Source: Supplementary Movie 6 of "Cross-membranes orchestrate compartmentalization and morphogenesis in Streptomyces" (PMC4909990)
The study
The authors use light microscopy, cryo-electron tomography and photobleaching to examine membrane assemblies inside the vegetative hyphae of Streptomyces, filamentous bacteria whose long hyphae hold many chromosomes and have few cross-walls.

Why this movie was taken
It is one of the fluorescence recovery after photobleaching (FRAP) experiments. The hyphae are Streptomyces coelicolor M145 constitutively expressing eGFP (green, free in the cytosol) and stained with the membrane dye FM5-95 (red). A compartment on one side of a membrane-stained site is bleached with the laser (25% intensity, 8 s). Cell walls are not stained. Panels from left to right appear to be FM5-95, eGFP, their overlay, and a transmitted-light image. Frames are 17 s apart; the printed clock runs from -51 to 357 s, with negative times presumably before the bleach. Scale bar 5 µm. The frames shown do not mark the bleached region.

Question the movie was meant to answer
After GFP is bleached on one side of a membrane-stained site, how does green fluorescence change over time on each side of it?

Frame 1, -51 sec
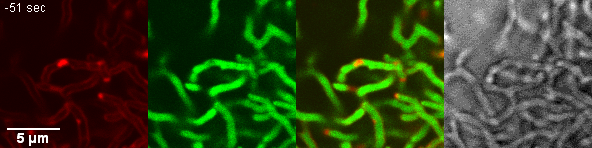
Streptomyces hyphae are long tubes of shared cytoplasm holding many chromosomes. Peptidoglycan cross-walls divide them only occasionally, so soluble proteins can normally diffuse over long stretches. Here free eGFP reports that cytosol, and FM5-95 outlines the plasma membrane and marks sites where extra membrane has accumulated. Small cytosolic proteins such as GFP cross micrometres of bacterial cytoplasm within seconds or less, so an open hypha should refill a bleached region almost at once. A membrane-stained site that seals the tube would instead keep the bleached side dark and its neighbour bright. Partial recovery or slow loss next door would suggest a leaky barrier.

Before the bleach, the hyphae are filled with eGFP. The arched hypha carries an intense FM5-95 patch on its shoulder, and eGFP is bright on both sides but dips at the patch, probably because membrane displaces cytosol there. Lower down, eGFP is interrupted on either side of a short bright segment, with membrane stain at one of these gaps; these could be compartment boundaries, or places where a hypha leaves the focal plane. Similar brightness across the patch does not show that the cytoplasm is connected, since constitutive expression would fill two sealed compartments equally. Cell walls are unstained, so a cross-wall within the patch cannot be excluded.

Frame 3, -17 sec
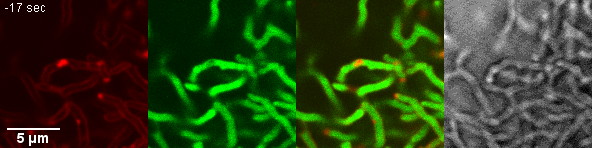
The hyphae hold steady over these 34 s, which gives the baseline for the bleach. eGFP stays about equally bright on both sides of the FM5-95 patch, and in neighbouring hyphae, so routine imaging is not noticeably depleting it; a later sharp loss confined to one compartment could be put down to the laser. This steadiness still does not reveal whether the two sides exchange protein, because at equal concentrations eGFP could cross in both directions with no net change.

The patch keeps its place and shape, and the eGFP dip stays with it. The extra membrane is therefore a lasting structure on this timescale, probably anchored or too large to drift, rather than a passing vesicle. The eGFP gaps around the short lower segment also persist, which fits either boundaries or a fixed tilt out of focus. Hyphal tips typically extend micrometres per hour, so no growth would be expected to show here.

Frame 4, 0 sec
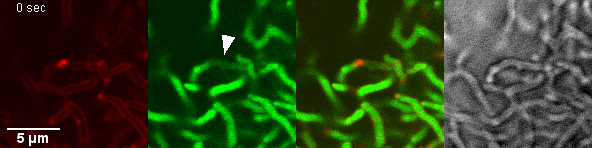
The laser has destroyed most eGFP fluorescence in the arched hypha on one side of the FM5-95 patch, the roughly 3 µm stretch marked by the arrowhead; its darkest part has lost about 80%. Cytosol beyond the patch stays much brighter, so the two sides have not equalised. In open cytoplasm, eGFP should have mixed over these few micrometres during the 8 s bleach (GFP in E. coli diffuses at 3–14 µm²/s; PMC3182251), so the contrast already suggests restricted diffusion. eGFP falls gradually across the patch, over 1 µm or more, rather than in a sharp step, which fits a long obstructed zone as well as one thin barrier, though optical blur and the edge of the laser spot would also smooth it. The stretch is darkest beside the patch and brighter toward its far end, where hyphae overlap, so it is not evenly dim.

The unbleached limb has also lost about a quarter of its eGFP, more beside the patch, while the short lower segment keeps its brightness. That could be leakage during the bleach or stray laser light. FM5-95 fades too, by about half in the bleached stretch and a quarter or more in the other limb, so stray light or spread of bleached dye through continuous membrane is possible. The patch itself keeps its place, and an unstained cross-wall remains possible.

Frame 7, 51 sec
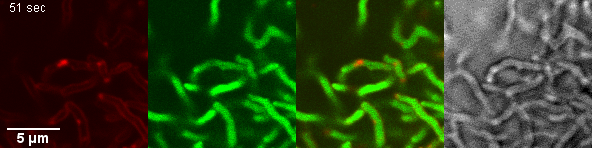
EGFP is probably moving through the membrane-stained site from the unbleached limb into the bleached stretch, so the two cytoplasms appear to be connected. The bleached side brightens by 17 s and has roughly doubled by 51 s, while the unbleached limb loses about a fifth, leaving little difference in their average brightness. This paired gain and loss is what diffusion down a concentration gradient would produce. New eGFP synthesis or reversible dark states could brighten the bleached side but would not drain its neighbour, and other hyphae hardly dim, arguing against general photobleaching. The visible loss covers only about half of the gain, however. The limb may continue out of the focal plane, or some eGFP may enter from the far end of the bleached stretch.

Exchange takes tens of seconds, far slower than expected in open cytoplasm, whereas the bleached stretch fills at a similar relative rate along its length. That fits rapid mixing inside the stretch and a bottleneck at its boundary, probably the patch, with narrow openings or a tortuous path through the membrane; even filling does not itself show where the eGFP enters. FM5-95 staining there changes little. A fully sealed septum now looks unlikely, though a perforated or incomplete cross-wall remains possible. The limb's dimming at 0 s was probably partly early leakage.

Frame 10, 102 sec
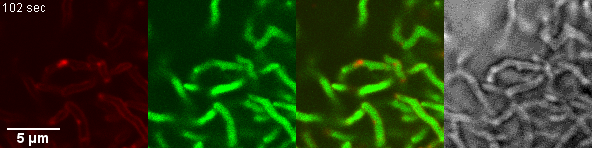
EGFP is still entering the bleached stretch of the arched hypha, but more slowly. From 51 to 102 s this side brightens by about a fifth while the unbleached limb dims by about a fifth, so the two pass through equal brightness instead of settling there. Refilling follows a time constant of roughly 50 s, much longer than open cytoplasm of this length would need, which keeps the case for a restricted entry.

By 102 s the bleached side is the brighter one on average. Diffusion between two compartments can remove a difference but cannot reverse it, so something besides exchange must contribute. The part of the limb farthest from the patch fades most, and hyphal outlines are shifting as the focus drifts, so the limb is probably leaving the focal plane; extra eGFP from the far end of the bleached stretch is also possible. The bleached side remains well below its starting level, as expected if only surviving eGFP is shared.

The short lower segment remains much brighter than the arch. If it belongs to the same hypha, one of its eGFP gaps may be a sealed boundary; it could also be a separate hypha. The FM5-95 patch stays in place, so eGFP has redistributed without visible rearrangement of the membrane.

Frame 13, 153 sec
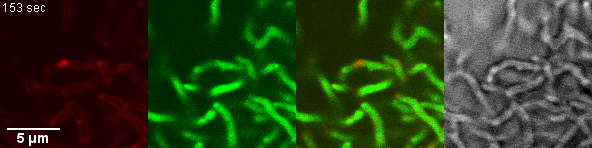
The bleached stretch of the arched hypha reaches a plateau: eGFP rises slightly to about 119 s and then holds to 153 s. This is the endpoint expected when a connected pool has mixed. Molecules may keep crossing in both directions, but the movie can no longer show it.

The two sides do not look equally bright, however. The unbleached limb keeps fading, most strongly away from the patch, to about 60% of the bleached side's brightness. Nearby hyphae fade much less, so photobleaching alone does not explain it; a further loss of eGFP would not explain it either, because the bleached side is no longer gaining. Focus drift carrying the limb out of the optical section is the likelier cause.

The short lower segment also dims, by about 15% in this interval, though it is still somewhat brighter than the bleached stretch. It lies beside the fading limb, so focus may affect both, but slow draining of eGFP cannot be excluded. The arch stays below its pre-bleach level. New eGFP should add little within the recovery period, since the GFP chromophore takes about 4–6 min to mature in E. coli (PMC3796512).

The FM5-95 patch stays in place, so this assembly seems to slow exchange without separating the two cytoplasms.

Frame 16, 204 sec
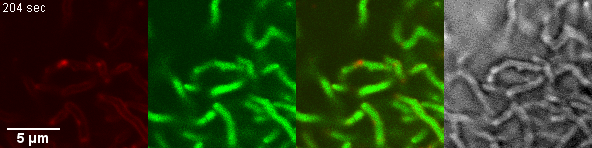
The bleached stretch of the arched hypha holds its refilled level between 153 and 204 s, so the plateau has now lasted longer than the main recovery. No further net entry of eGFP is visible. The unbleached limb falls to about half the bleached side's brightness, so an equal level across the patch cannot be claimed. Because the bleached side does not gain in return, this fading is more likely a loss of focus along the limb than continued flow.

eGFP remains lowest through the FM5-95 patch and just beside it on the unbleached side, below both the limb's shoulder and the bleached stretch. A minimum between two brighter regions cannot be a remaining concentration gradient. It fits membrane occupying part of the hypha and leaving less room for cytosol, as before the bleach, though a local tilt out of focus could contribute. A reduced cytosolic cross-section is also a plausible reason why exchange was slow.

The short lower segment keeps dimming and is now about as bright as the refilled stretch; the longer hypha beside it remains brighter. The segment therefore no longer provides clear evidence for a sealed boundary.

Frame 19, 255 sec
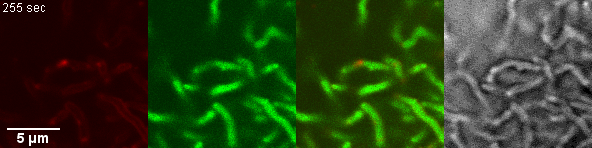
The bleached stretch of the arched hypha stays near its plateau from 204 to 255 s, dimming slightly with the unbleached hyphae around it, so no further net entry of eGFP is visible. The unbleached limb remains at about half its brightness. The FM5-95 patch keeps its place, so there is no sign that the path through the membrane opens or closes. A late closure could go unseen, because once exchange has run its course, a sealed compartment would hold the same level.

The short lower segment dims by about an eighth, somewhat more than most other hyphae, and is no longer clearly brighter than the refilled stretch. Its FM5-95 outline is also losing definition, so mild photobleaching and focus drift probably explain most of the change. The arch does not brighten in return, which argues against much eGFP passing from the segment into it, but a small leak would be hidden by the general fading. Whether the segment is sealed off, or belongs to a separate hypha, therefore remains open.

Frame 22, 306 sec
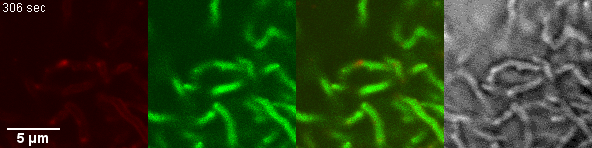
The arched hypha changes little between 255 and 306 s. eGFP shows no new net movement across the membrane-stained site, and the FM5-95 patch stays in place though fainter. The unbleached limb that curves down from the patch has less than half the average brightness of the refilled stretch. This difference barely changes now, and it has the wrong direction for a gradient left by the bleach, so focus along the limb probably sets it rather than unequal eGFP concentration.

The short lower segment continues its slow dimming, by about a tenth here, as do other hyphae. Such a sustained decline is not flicker, but the arch gains nothing from it.

If eGFP did refill the stretch through the patch, that shows only that a protein of about 27 kDa can pass. Ribosomes, large complexes or chromosomes might still be held back, so the membrane assembly could partly separate the cytoplasm by size while small proteins mix. This movie cannot test that possibility.

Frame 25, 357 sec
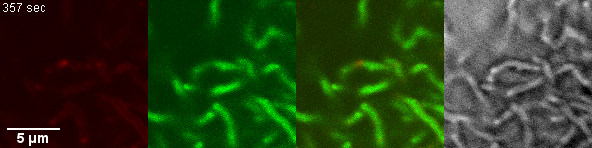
The arched hypha fades slightly on both sides of the membrane-stained site between 306 and 357 s, by about a tenth, with no exchange apparent between them. Other hyphae fade too, so this is probably photobleaching and focus drift. The movie ends with the once-bleached stretch at roughly twice the brightness of the unbleached limb. The FM5-95 patch is much fainter but still in place, so the membrane assembly persists at this resolution.

The speed of the earlier exchange hints at how tight the passage is. Assuming GFP diffusion as in E. coli (3–14 µm²/s; PMC3182251), compartments about 3 µm long and an obstruction 0.5–1 µm long, equalising with a time constant of about 50 s would require an open path of roughly 0.1–1% of the hyphal cross-section. The partial eGFP dip at the patch suggests a milder narrowing, so the reduced cytosolic space I proposed at 204 s probably cannot explain the delay alone. Fine pores, winding channels or a perforated cross-wall are likelier. The estimate assumes that all recovery came through the patch, and this is one site; others might be sealed.

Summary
Streptomyces hyphae share cytoplasm over long distances, and this arched hypha carries a dense FM5-95 membrane patch, about 1 µm long, across which free eGFP was tested for movement. From -51 to -17 s eGFP was bright and steady on both sides. At 0 s the arrowheaded stretch had lost about 80% of its eGFP in its darkest part, while cytosol beyond the patch had lost about a quarter; eGFP fell gradually across the patch. The bleached stretch then refilled with a time constant near 50 s and levelled off by about 119 s at roughly 60% of its starting brightness. The neighbouring limb dimmed as it refilled, matched it at about 51–68 s and kept fading, to about half its brightness from 204 s. That later fading is probably focus drift, since hyphal outlines change steadily through the movie. A short lower segment stayed brighter than the arch at first but had dimmed to the level of the refilled stretch by about 204 s. The membrane patch kept its place, although FM5-95 faded strongly, probably by photobleaching, so subtle membrane rearrangement cannot be excluded. The simplest reading is a membrane-rich site that slows a small protein without sealing the hypha.

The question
EGFP fell sharply on the bleached side at 0 s, recovered visibly by 17 s, reached most of its plateau by 102 s, held it from about 119 to 204 s, then faded slightly with other hyphae. On the other side it was about a quarter lower at 0 s, lost a further fifth by 51 s and continued to fall to the end. The -51, 0, 51 and 119 s frames show this best. The movie answers the direction of early change clearly but the route only partly. Paired gain and loss favour passage through the patch. In the paper's companion movie of a sealed site (Supplementary Movie 7), the neighbour shows no comparable loss during or soon after the bleach. That sealed tip nevertheless brightens briefly by 17 s, so part of the first rise here could be reversible bleaching. The visible loss also covers only about half of the gain, so inflow from the far end of the bleached stretch, or cytoplasm out of the focal plane, is possible. An unstained perforated cross-wall cannot be excluded, and because the display is saturated before the bleach, the fractions are approximate.

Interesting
First, the contrast at 0 s and recovery over tens of seconds suggest a very tight passage, such as pores or winding channels, with an open path of perhaps 0.1–1% of the cross-section if all the eGFP came through the patch. I am moderately confident. Faster imaging, measured diffusion in open hyphae and tomography of the same site, with fluorescent proteins of several sizes, would test it.

Second, the short lower segment kept its eGFP during the bleach, and one of its gaps carries membrane stain, so some membrane sites may be sealed while others are open. Confidence is low, because the segment later dims faster than most hyphae, which could be focus or slow draining, and it could be a separate hypha. Bleaching that segment, with a cell-wall stain and a focal stack, would tell.

Third, the bleached stretch overtakes the donor limb between about 51 and 102 s and ends about twice as bright, although both began similarly bright. Two-compartment mixing should not overshoot, and a fixed tilt should also show before the bleach. Focus drift is likelier, because the limb fades most away from the patch and a neighbouring hypha's outline also changes; inflow from elsewhere is possible. A volumetric repeat with a second, unbleached cytosolic marker would separate these.

